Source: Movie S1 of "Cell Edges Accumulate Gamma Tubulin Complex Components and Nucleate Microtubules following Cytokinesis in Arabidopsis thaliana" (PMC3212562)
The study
The authors use live imaging of Arabidopsis thaliana roots, leaves and cotyledons to ask how microtubules are initiated and organised in plant epidermal cells, particularly in cells that have recently divided.

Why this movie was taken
It follows microtubule growth in young leaf (cotyledon) epidermal cells of Columbia-background seedlings; no mutation or drug treatment is mentioned. EB1b-GFP (35S promoter) marks growing microtubule plus ends as spots; RFP-TUB6 (Ubiquitin 1 promoter) labels microtubules. Left: EB1b-GFP, grey. Middle: merge, EB1b red and TUB6 green (swapped relative to the protein names). Right: RFP-TUB6, grey. Spinning disk confocal, one frame every 12 s, printed clock 00:00 to 04:00 (min:s). The scale bar length is not stated for the movie (5 µm in the related figure). The caption links it to Figure 3b, whose legend says the cells are of the guard cell lineage and that vacuolar anthocyanin autofluorescence obscures microtubules; Figure 3C is the one described as two-colour, so the exact match is unsure.

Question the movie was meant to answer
Where are growing microtubule ends seen, and in which directions do they move relative to the cell edges?

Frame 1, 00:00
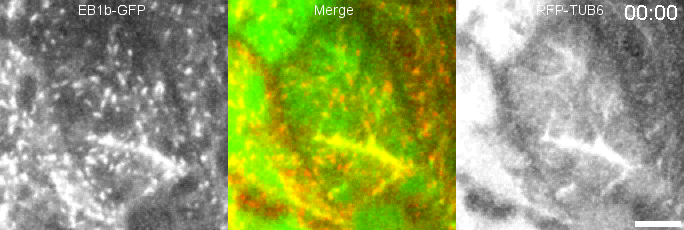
These are young cotyledon epidermal cells, probably of the guard cell lineage, building the microtubule array beneath the plasma membrane that guides cellulose deposition. Plant cells lack centrosomes, so cortical microtubules start at dispersed sites, in other work mostly γ-tubulin complexes, often on existing microtubules. Division dismantles the interphase array, and each daughter must rebuild it, including along the new wall. EB1b binds the growing plus end and leaves when growth stops, so each comet is a polymerising microtubule, and its path should show whether cell edges launch or receive growth.

At 00:00 many microtubules are growing at once, with EB1b comets scattered over the cell faces. Both EB1b and TUB6 concentrate in one band crossing the cell area, so microtubules and growing ends are dense there. This is probably the edge of a recently formed cross wall; a late phragmoplast, the division array that builds that wall, is an alternative. Short TUB6 strands splay from the band into the cell faces, linking it to the cortex, but a still frame cannot give their polarity. Few other microtubules resolve, partly because the broad haze in the TUB6 channel is probably vacuolar anthocyanin, so EB1b is the safer guide to growth here.

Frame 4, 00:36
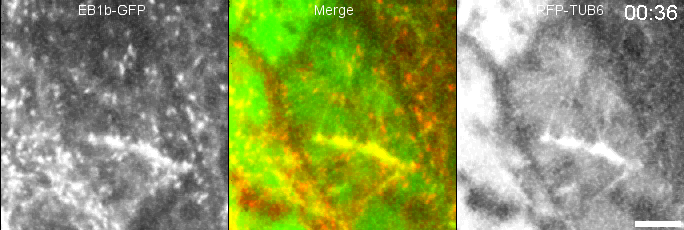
The microtubule array turns over within seconds while its dense site stays put, and growth on the face that the strands enter already runs mainly away from the band. Comets cannot be followed one by one at 12 s, but as a population their pattern on this face matches the next frame best when shifted outward, by about 0.8 scale-bar lengths per minute. That is about 4 µm/min if the bar is 5 µm, close to the 4.15 µm/min reported for EB1 comets on plant cortical microtubules (PMC1087477). The first step is weak, but the next two are clearly outward.

The band keeps its position and both markers, so growing ends are probably replenished there, by local nucleation, arriving microtubules or both. It neither widens nor splits. In a phragmoplast, plus ends face the forming wall (PMC11074315), so growth away from the band favours the edge of a new wall.

Fine TUB6 strands still fan into this face. The stout mid-band spur has thinned at its base, though strands continue farther out, while the straight strand near one end persists. Edge-attached microtubules are thus being remodelled, but whether they were nucleated there is not shown.

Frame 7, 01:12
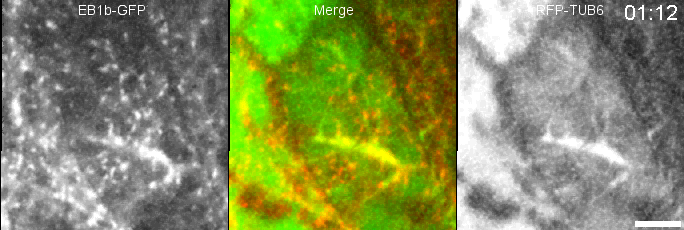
The face bordering the band gains growing microtubules, and their plus ends continue to move away from the band. Comets in the strip beside the band rise from about 8 at 00:36 to about 14 at 01:00 and 12 at 01:12, a rise within counting scatter. Their shared outward displacement is clear from 00:36 to 00:48 and from 01:00 to 01:12. It is ambiguous close to the band from 00:48 to 01:00, although comets farther across the face move outward throughout. An upright EB1b streak stands at the same place on the band at 00:48 and again at 01:12, with only faint TUB6 beneath it. With outward growth on this face, these are probably successive microtubules starting at or rounding the edge, although the frames do not show nucleation itself.

Along the band, EB1b weakens toward one end and concentrates toward the other, where the band meets a second strand at a corner. TUB6 stays strong at the weakening end, so growth fluctuates locally on a more stable microtubule population. The brightest part of the band is saturated in TUB6, so steadiness there cannot be judged. The band still neither widens nor splits.

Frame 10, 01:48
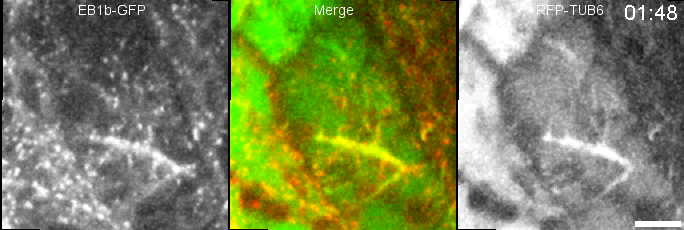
The edge keeps its dense microtubule population and now holds a distinct microtubule track leading onto the adjoining face. At mid-band a TUB6 strand becomes clear from 01:24 to 01:36 and remains at 01:48, joining the band to microtubules farther out. Its TUB6 contrast near the band rises by about three quarters between 01:12 and 01:36. An EB1b streak lies on its inner part at 01:36 and 01:48. Comets on this face continue to move outward as a population, most clearly from 01:12 to 01:24, so the streak probably marks plus ends leaving along this track. Comet numbers beside the band slip only slightly by 01:48, too little to call a pulse.

The strand near the far end keeps its base, while its outer part has become faint. Edge-attached microtubules therefore have unequal lifetimes, as dynamic instability predicts.

EB1b now runs more evenly along the band, and at 01:48 a short streak projects past the corner, possibly a plus end growing beyond it. TUB6 shows the second strand joining there more clearly, consistent with bundles along two meeting edges. The continuous EB1b probably reflects overlapping comets, although 35S-driven EB1b may also bind along microtubule sides, so band brightness alone cannot measure nucleation.

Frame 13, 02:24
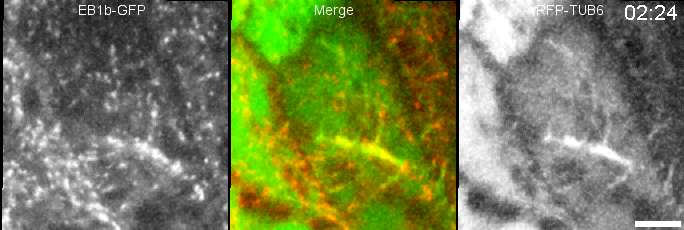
The mid-band track persists, and growing ends appear to use it repeatedly. TUB6 shows the strand at 02:00, 02:12 and 02:24 with much the same reach into the face, several micrometres if the bar is 5 µm. It looks sharpest at 02:24 but has not measurably lengthened. EB1b changes faster: a comet lies partway along the strand at 02:00, comets lie farther out at 02:12, and another is bright on its outer part at 02:24, with weaker EB1b nearer the band. Since comets across this face move outward as a group, clearly from 01:48 to 02:12 and less so in the last step, these are probably successive plus ends following a shared path from the edge. Several microtubules bundled along one path would explain why the strand outlasts each comet.

Along the band, EB1b breaks from a near-continuous line into patches by 02:12 and weakens at the end away from the corner by 02:24, while TUB6 persists there. The strand meeting the corner dims in TUB6 by 02:24, probably through depolymerisation. Growth sites therefore shift along a longer-lived bundle. The band neither splits nor widens, continuing to favour a new wall's edge.

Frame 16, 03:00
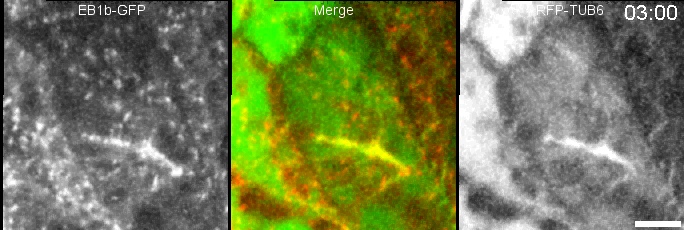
The mid-band track thins while growth away from the edge continues. TUB6 still shows the strand at 02:36, then it loses about a third of its contrast by 02:48, although a faint line along the same path remains at 03:00. Some of its microtubules have probably depolymerised, though a small focus change could contribute. Comets on this face keep moving outward in every step, most clearly farther from the band, so loss of the strand does not mean that outward growth has stopped.

EB1b concentrates where the strand meets the band at 02:48 and 03:00, as a short projection. Plus ends are therefore probably starting out, or passing the edge, at the same place again. Both views fit a site used by successive microtubules, but neither separates new nucleation from rescue of a shortened one.

Along the edge, EB1b recovers from patches to a continuous line, including at the end away from the corner. Growth has probably resumed along the existing bundle, though side-binding EB1b may contribute. EB1b also brightens at the corner by 03:00, but its direction there is unresolved.

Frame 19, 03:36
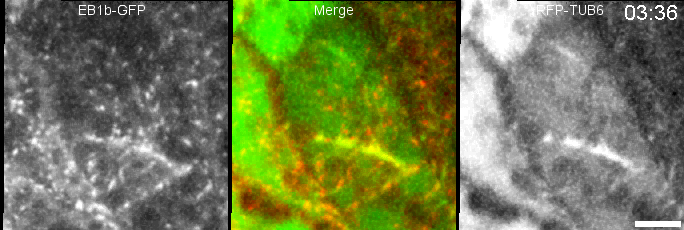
The edge loses microtubules at some places while sending plus ends onto the face more clearly than before. From 03:12 to 03:36 comets close to the band move outward together, at about the same speed as earlier, giving the strongest outward signal so far near the edge. Growth on this face is therefore directed away from the band, even though each comet cannot be followed with certainty.

The mid-band strand is still faintly present at 03:12 and fades toward its level of the first minute by 03:36, so its microtubules have probably been lost by catastrophe and shrinkage.

The bundle itself also remodels. A stretch near the end away from the corner, already thinner in TUB6, becomes a distinct gap from 03:12 and is deepest at 03:36, leaving an isolated spot. Some microtubules there have probably depolymerised, though focus could contribute. An EB1b streak lies close to the gap at 03:36, possibly regrowth that has not yet refilled it.

EB1b on the band weakens at 03:24 and 03:36, while elongated comets are clear on both sides, as expected if both daughters of a recent division have active cortices. EB1b also marks the strand meeting the corner, although TUB6 there is faint.

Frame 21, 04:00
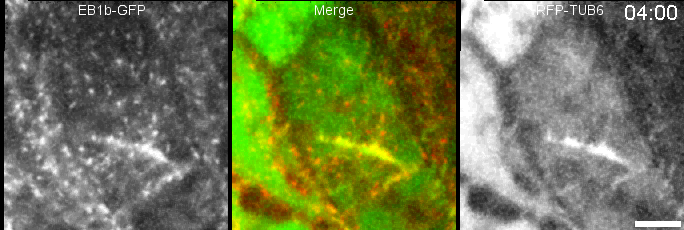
The edge supports another burst of growth and partly repairs its bundle. At 03:48 several EB1b streaks stand upright on the band, the clearest on a short TUB6 spur in its densest part. By 04:00 those streaks have gone and comets lie a little farther out. Comets across the face continue outward in both steps, although the last step is ambiguous right beside the band.

The TUB6 gap partly refills by 04:00, probably by regrowth from the EB1b-marked ends seen nearby at 03:36; a small focus shift could contribute. EB1b strengthens along the strand meeting the corner, where TUB6 is a little clearer, so that edge is probably growing too.

Over four minutes, comets on the spur-bearing face move predominantly away from the band, at about 4 µm/min if the bar is 5 µm, with no detectable inward stream. On the opposite face one stream also leaves the band and another runs beside it, away from the corner. Growth away from an unsplit, unwidened band suits a new wall's edge better than a phragmoplast, whose plus ends point toward the forming wall (PMC1087477). The microtubules may be nucleated at the edge or arrive up the wall and round it; nucleation itself is not seen.

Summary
Epidermal cells without centrosomes build cortical microtubules from dispersed sites. Here an edge, probably of a recent cross wall, stays rich in microtubules while plus ends grow away from it onto the cell face. From 00:00 to 04:00 TUB6 marks a persistent band there, and EB1b comets occur along it and across the faces. On the face bearing the spurs, comets advance predominantly outward at about 0.8 scale-bar lengths per minute, about 4 µm/min if the bar is 5 µm. A mid-band TUB6 strand becomes clear by 01:36, carries EB1b comets through 02:24, thins by 02:48 and fades by 03:36. A thin stretch of the band becomes a gap from 03:12 and partly refills by 04:00, probably by regrowth, and new EB1b-positive spurs appear at 03:48. The edge thus behaves like a durable bundle that feeds shorter-lived microtubules outward. The band neither splits nor widens, and in a phragmoplast plus ends point toward the forming wall (PMC1087477, PMC11074315), so outward growth favours a wall edge without proving its age.

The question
The movie largely answers it. Growing ends occur across the cell faces and are concentrated along the band and, intermittently, the strand meeting its corner (00:00, 01:12, 03:00, 04:00). Single comets cannot be linked securely across 12 s, but their shared displacement can be measured. On the spur-bearing face it points away from the band in nearly every step, most clearly close to the edge at 03:12–03:36, and continues far across the face. Inward movement there is no commoner than chance pairing, although occasional inward comets cannot be excluded. On the opposite face one stream also leaves the band and another runs beside it, away from the corner. The origin is less certain: the ends could be nucleated at the edge or come up the new wall and round it. Nucleation is not seen directly.

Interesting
1. The mid-band site is used repeatedly: paired strands at 00:00–00:24, a lasting track from about 01:24 to 02:36, EB1b at its base at 02:48–03:00 and a spur at 03:48. Recurrence is clear, its cause uncertain: a lasting nucleation site, rescue, or growth along a shared bundle. Imaging a γ-tubulin complex marker with TUB6 every 1–2 s would separate these.

2. The two faces meeting at the band differ. Growth on one is almost uniformly outward, while on the other it divides between leaving the band and running beside it, and clear spurs are fewer. The daughters may organise their arrays differently, as could follow an asymmetric division, but a tilted wall or the shape of the smaller face could do the same. Confidence is low to moderate. Three-dimensional imaging with a plasma-membrane marker, across many sister pairs, would test it.

3. EB1b along the band becomes patchy and recovers (02:12–03:00), and its end away from the corner weakens at 00:48–01:00 and 02:24 while TUB6 stays there. Growth may come in bursts along longer-lived microtubules. Focus and EB1b side-binding could contribute, the image dims as the movie runs, and TUB6 is saturated in the brightest part, so confidence is moderate. Faster imaging with native-promoter EB1b, plus photobleaching of TUB6 in the band, would measure growth and turnover separately.

